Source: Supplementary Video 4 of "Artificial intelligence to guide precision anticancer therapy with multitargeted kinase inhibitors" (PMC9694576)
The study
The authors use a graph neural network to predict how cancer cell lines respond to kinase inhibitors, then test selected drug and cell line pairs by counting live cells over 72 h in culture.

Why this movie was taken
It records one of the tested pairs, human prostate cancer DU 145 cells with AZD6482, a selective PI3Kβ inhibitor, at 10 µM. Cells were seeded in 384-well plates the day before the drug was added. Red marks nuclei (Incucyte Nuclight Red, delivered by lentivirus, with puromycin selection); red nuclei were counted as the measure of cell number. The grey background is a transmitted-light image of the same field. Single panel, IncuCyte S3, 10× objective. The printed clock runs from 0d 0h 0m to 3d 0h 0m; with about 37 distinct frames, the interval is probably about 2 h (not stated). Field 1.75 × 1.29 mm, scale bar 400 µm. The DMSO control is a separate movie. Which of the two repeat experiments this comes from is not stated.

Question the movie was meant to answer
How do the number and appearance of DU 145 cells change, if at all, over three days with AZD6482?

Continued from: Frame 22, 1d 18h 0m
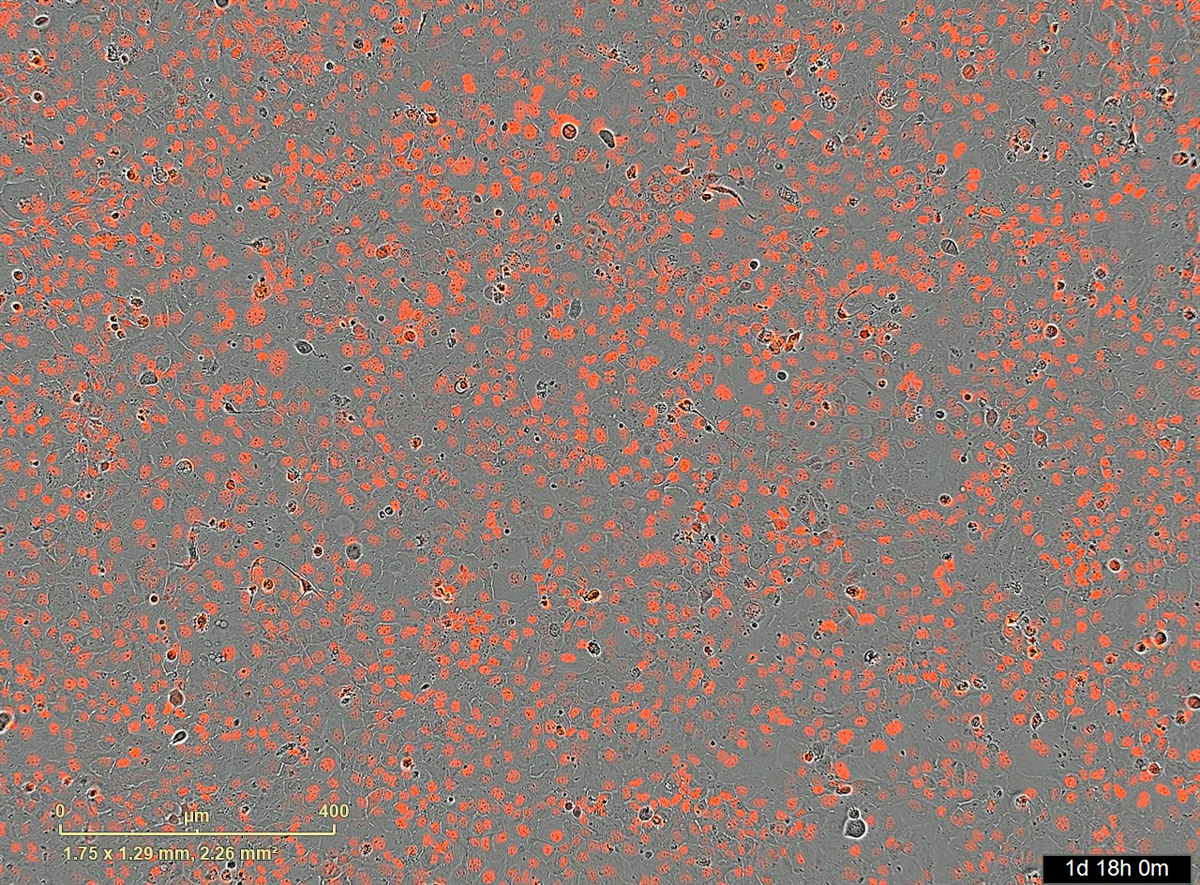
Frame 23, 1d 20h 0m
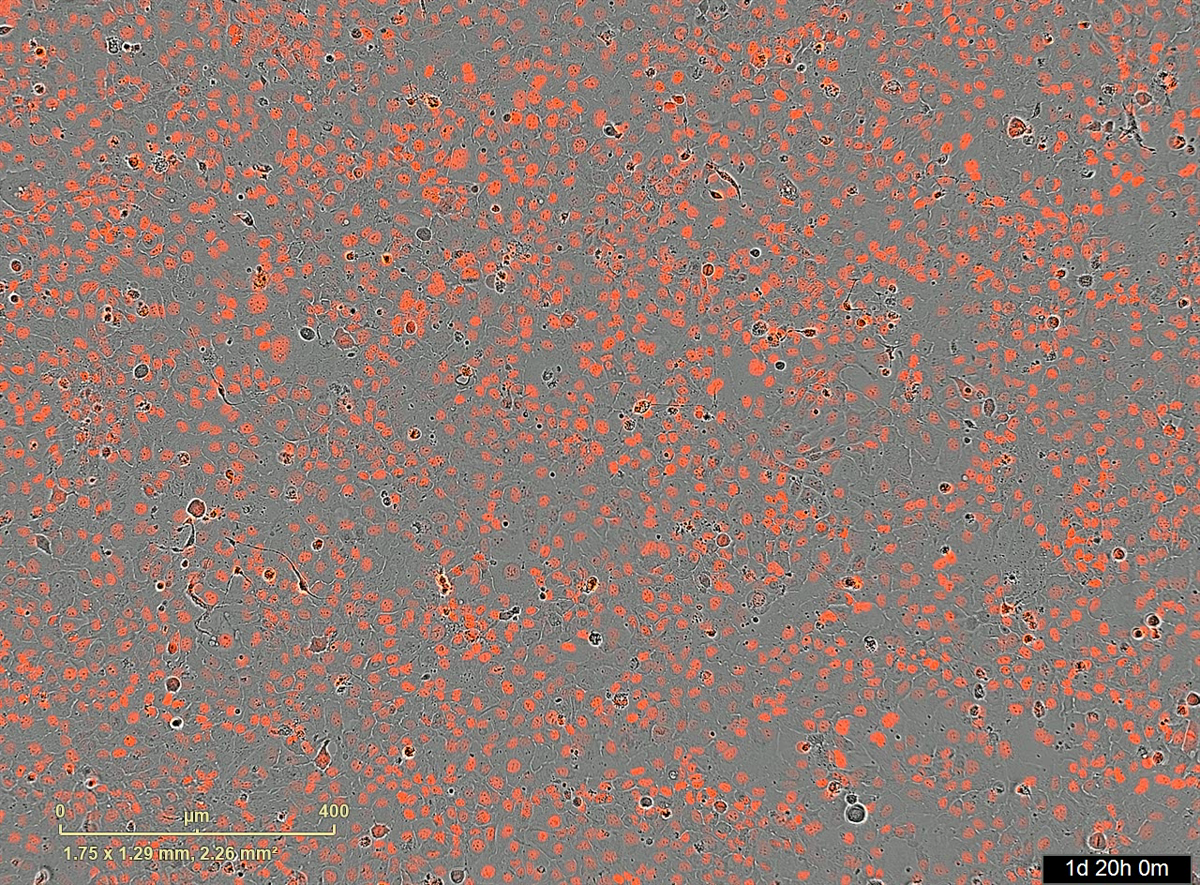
The DU 145 sheet contracts locally, mainly in one patch on the left, rather than everywhere at once. There the angular cell I described keeps its long curved process, which spans several cell widths. Nearby, a labelled cell stands rounded above a dark, tethered spindle, and other compact labelled cells appear toward the left and lower edges. On the right, a labelled cell newly pulls to a point beside an older rounded one. The processes are probably retraction fibres, left where contracting cells still adhere. Refractile bodies across the whole field are hardly more common than at 1d 16h, so this does not yet show rising drug toxicity.

The labelled cell that rounded up above centre is no longer round. Re-flattening after mitosis would fit this timing, but I cannot identify daughters, and detachment is possible.

The large cell near the lower edge stays rounded, which strengthens the case that it is dying. Elsewhere labelled nuclei remain abundant, without visible population loss.

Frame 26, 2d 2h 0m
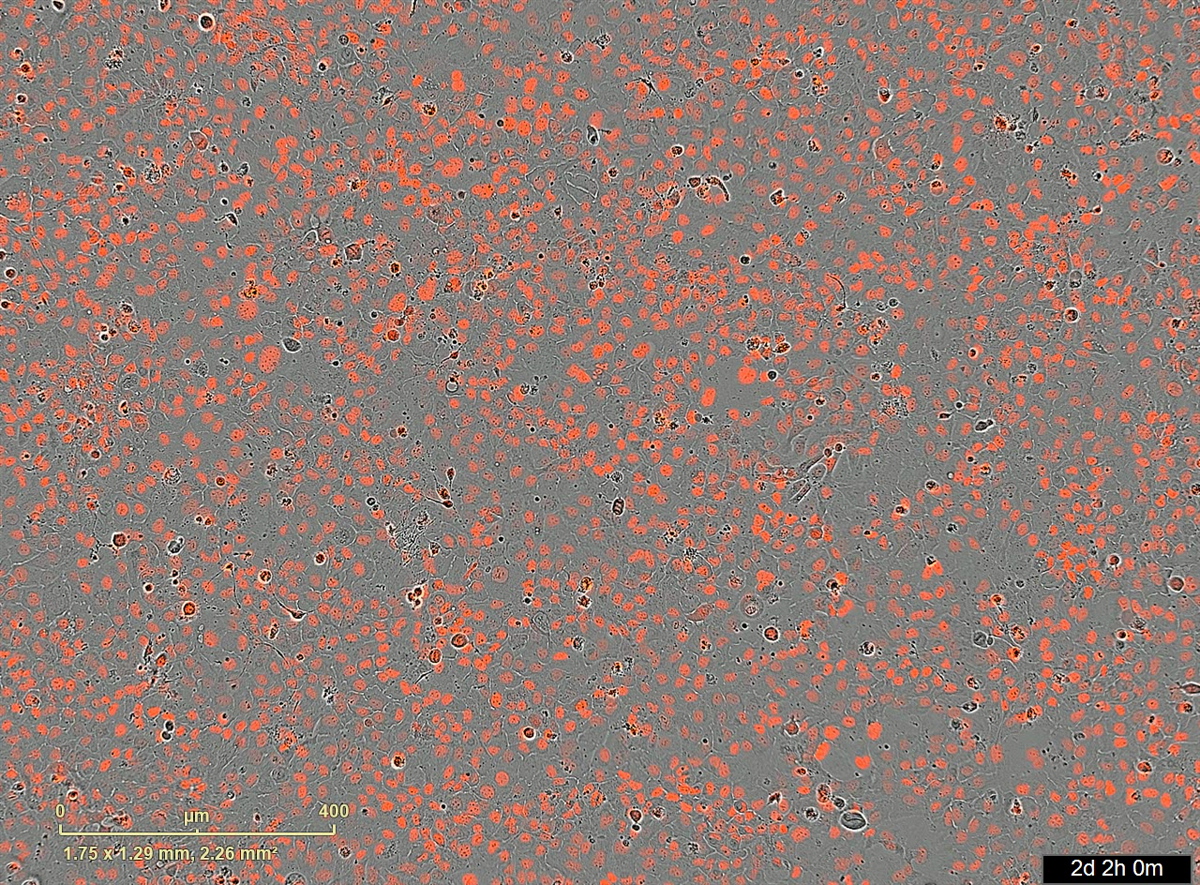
The DU 145 sheet continues to mix contraction with scattered death, and labelled nuclei increase only about 2% over these 6 h, so growth is slowing. On the left, the long curved process has largely gone, but its cell remains a compact spindle, so it retracts its tether without clearly re-spreading. The rounded labelled cell nearby is no longer round by 1d 22h, whether by division, flattening or loss, and the dark spindle below it becomes a compact body that stays. A few cell widths away, a different cell with a large labelled nucleus pulls in and is fully rounded by 2d 2h.

Other cells go further. A large rounded, labelled cell at the upper right becomes a granular cluster by 1d 22h and stays one, consistent with apoptosis. Left of centre, two labelled spindles contract progressively, while below them a flat area turns coarsely granular only at 2d 2h, perhaps a degenerating cell or settled debris.

Below centre, one labelled cell stays round from 1d 22h to 2d 2h and gains a similar neighbour; delayed mitosis or early death would fit. The large cell near the lower edge has not re-spread in about 12 h.

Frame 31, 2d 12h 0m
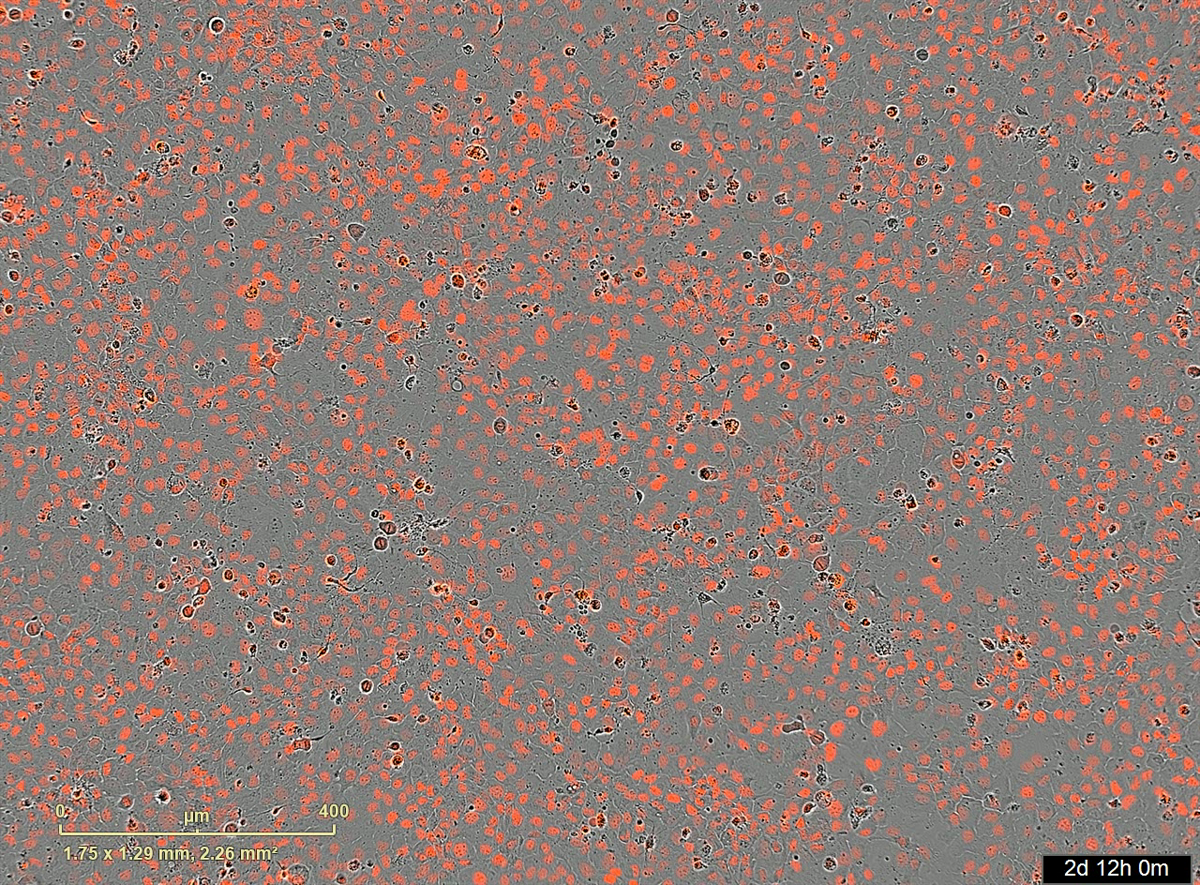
The DU 145 sheet now carries visibly more dying cells and fragments, although its flat layer still holds. Refractile, broken-up bodies rise by about a quarter in these 10 h, while in the DMSO field they hardly change. The large cell near the lower edge, rounded since about 1d 14h, stays whole until 2d 6h, is a cluster of rounded pieces by 2d 8h, then a smaller clump of debris that remains in place, which confirms that it was dying. Above centre, a dark, poorly labelled cell stretches out, becomes a lobed cluster by 2d 10h and separates into small bodies by 2d 12h, probably by apoptosis. Nuclight counts would largely miss such a death. Beside it, a curved, contracted cell with labelled material also gives way to compact rounded bodies.

Recovery continues too: the ridged, tethered cells right of centre largely flatten by 2d 4h–6h.

Remains accumulate in unchanged medium, so more debris need not mean faster killing, and crowding could contribute. The weaker rise in DMSO makes some late drug toxicity more likely, though this is one field of each. Labelled nuclei are now on a plateau, gaining only about 1%.

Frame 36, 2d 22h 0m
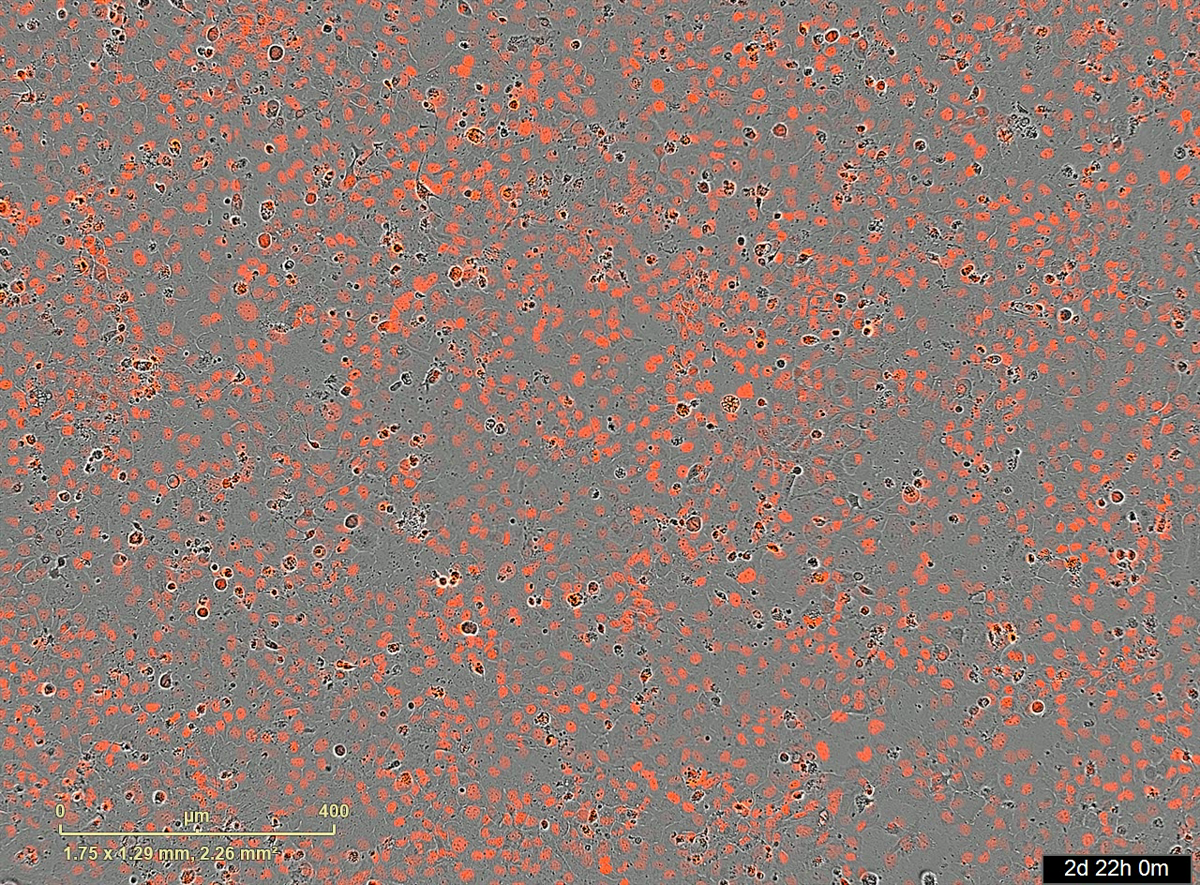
The DU 145 sheet keeps losing scattered cells, and their remains now litter more of it, but most labelled cells still lie flat. Broken-up bodies rise by about a third in these 10 h, and labelled nuclei stop increasing. Right of centre, a rounded, labelled cell already speckled at 2d 12h separates into a rosette of distinct Nuclight-labelled pieces by about 2d 16h–18h and is unchanged in kind at 2d 22h. That slow break-up fits apoptosis, although death after arrested mitosis could end similarly. Above centre, another labelled cell stays rounded through most of these 10 h, too long for ordinary mitosis, so it is probably stalled or dying.

Contraction continues cell by cell. An angular, tethered cell seen at 2d 20h is gone from its place by 2d 22h, when a different labelled cell has newly pulled in, trailing a long process. Fresh contractions at this stage show that attached cells still have working actomyosin and adhesions.

Undigested fragments may be accumulating because epithelial neighbours clear them slowly. No collapse follows, but dead cells' retained label could mask modest losses in the counts.

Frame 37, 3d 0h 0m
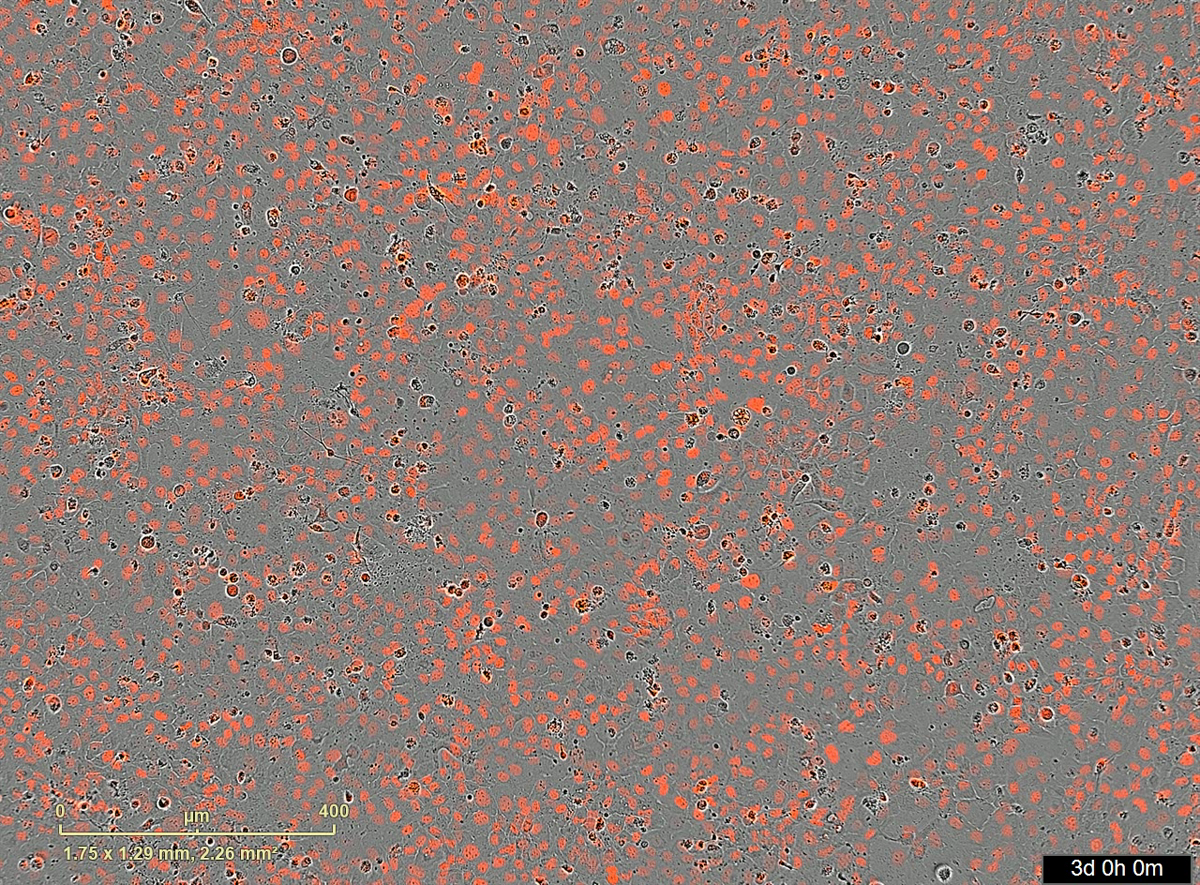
The DU 145 sheet reaches day three still largely intact, with contraction and death confined to scattered cells. On the left, the labelled, tethered cell stays compact while its processes now span a greater length, fitting retraction fibres or stretched contacts. Nearby, a small, poorly labelled angular cell has become a rounded body, and above it a pair of angular cells gives way to a rounded, labelled cell. Contraction can therefore lead to rounding, but these cells' fates are not shown. Other cells newly pull in left of centre.

The Nuclight-labelled rosette right of centre persists, so dead remains still hold label that could inflate counts.

Over three days labelled nuclei rise about 1.7- to 1.85-fold, against about 1.9- to 2.35-fold in the DMSO field, which starts at a similar density. The gap opens from about 1d 4h, before the late debris, so slower division probably contributes as well as death. This would fit a partial effect on cells only weakly dependent on PI3Kβ; a PI3Kβ/δ inhibitor also had little effect on PTEN-wild-type DU145-derived cells (PMC10838968). One field of each cannot establish its size.

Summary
DU 145 cells form an adherent epithelial sheet whose coverage depends on division, spreading, contraction and death. PI3K generally supports growth, survival and motility, but PTEN loss is what creates dependence on PI3Kβ, and DU 145 is PTEN-wild-type (PMC10838968).

At 0 h the sheet is nearly confluent, with bare patches along its lower edge and some rounded, probably dying cells. A minority contracts from about 6–10 h, opening gaps that neighbours mostly refill by 16 h; refractile cells increase at the same time in DMSO. Labelled nuclei rise fastest then, to nearly 1.5 times the start by 16 h. The lower-central patch closes at about 12–14 h, and the lower-right one shrinks steadily until it is mostly occupied by 1d 4h, so cells still spread in the drug.

Growth then slows, to a plateau at about 2d 4h–2d 16h. Contraction recurs cell by cell, reversing in some cells and ending in break-up in others. Fragmented bodies roughly double between 2d 0h and 3d 0h, yet most of the sheet remains attached.

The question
The movie answers this largely, with its DMSO control. Labelled nuclei in the field increase from about 1,400 to a plateau of about 2,600, then dip by about 2%: a 1.7- to 1.85-fold rise, depending on how crowded nuclei are separated. The DMSO field starts alike and rises 1.9- to 2.35-fold, ending about 15–25% higher than, rather than level with, the treated count or more. The curves run together for about a day and part from about 1d 4h, before debris builds up, so slower division probably contributes. DMSO cells go on to pile into dense heaps, which the treated sheet does not. Fragmented bodies double after 2d 0h in the drug but change little in DMSO, so late death is probably partly due to the drug. AZD6482 at 10 µM therefore slows this population modestly and neither stops spreading nor clears it. One field of each is compared, and dead fragments that keep Nuclight, and faintly labelled live cells, could bias counts in opposite directions.

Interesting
Contraction is often reversible. Around 10–16 h and later, groups of cells pull in and gaps close again. Since the early burst coincides with fast growth and also occurs in DMSO, it could reflect handling stress or mitotic rounding. I am fairly sure of the closure, less sure that the same cells re-flatten. Minute-scale imaging with RhoA and caspase reporters, with and without drug, would test it.

Giant, apparently multinucleate cells tolerate severe contraction. One at the left edge shrinks by 20 h and has probably partly re-flattened by 1d 8h–10h. It could be a polyploid survivor, but identity across frames is only probable. A membrane marker, DNA-content measurement and single-cell tracking would show whether such cells persist or divide.

Thin-walled rings about 50 µm across come and go. One above centre collapses at 1d 0h to a bubbly body, reopens by 1d 8h with a small sphere inside, and collapses again by 1d 18h. It could be a cell engulfed by entosis, a large vacuole or a blister. Confidence in the sequence is high, in its cause low. Mixed cultures in two labels, confocal sections and a lysosome marker would distinguish these.

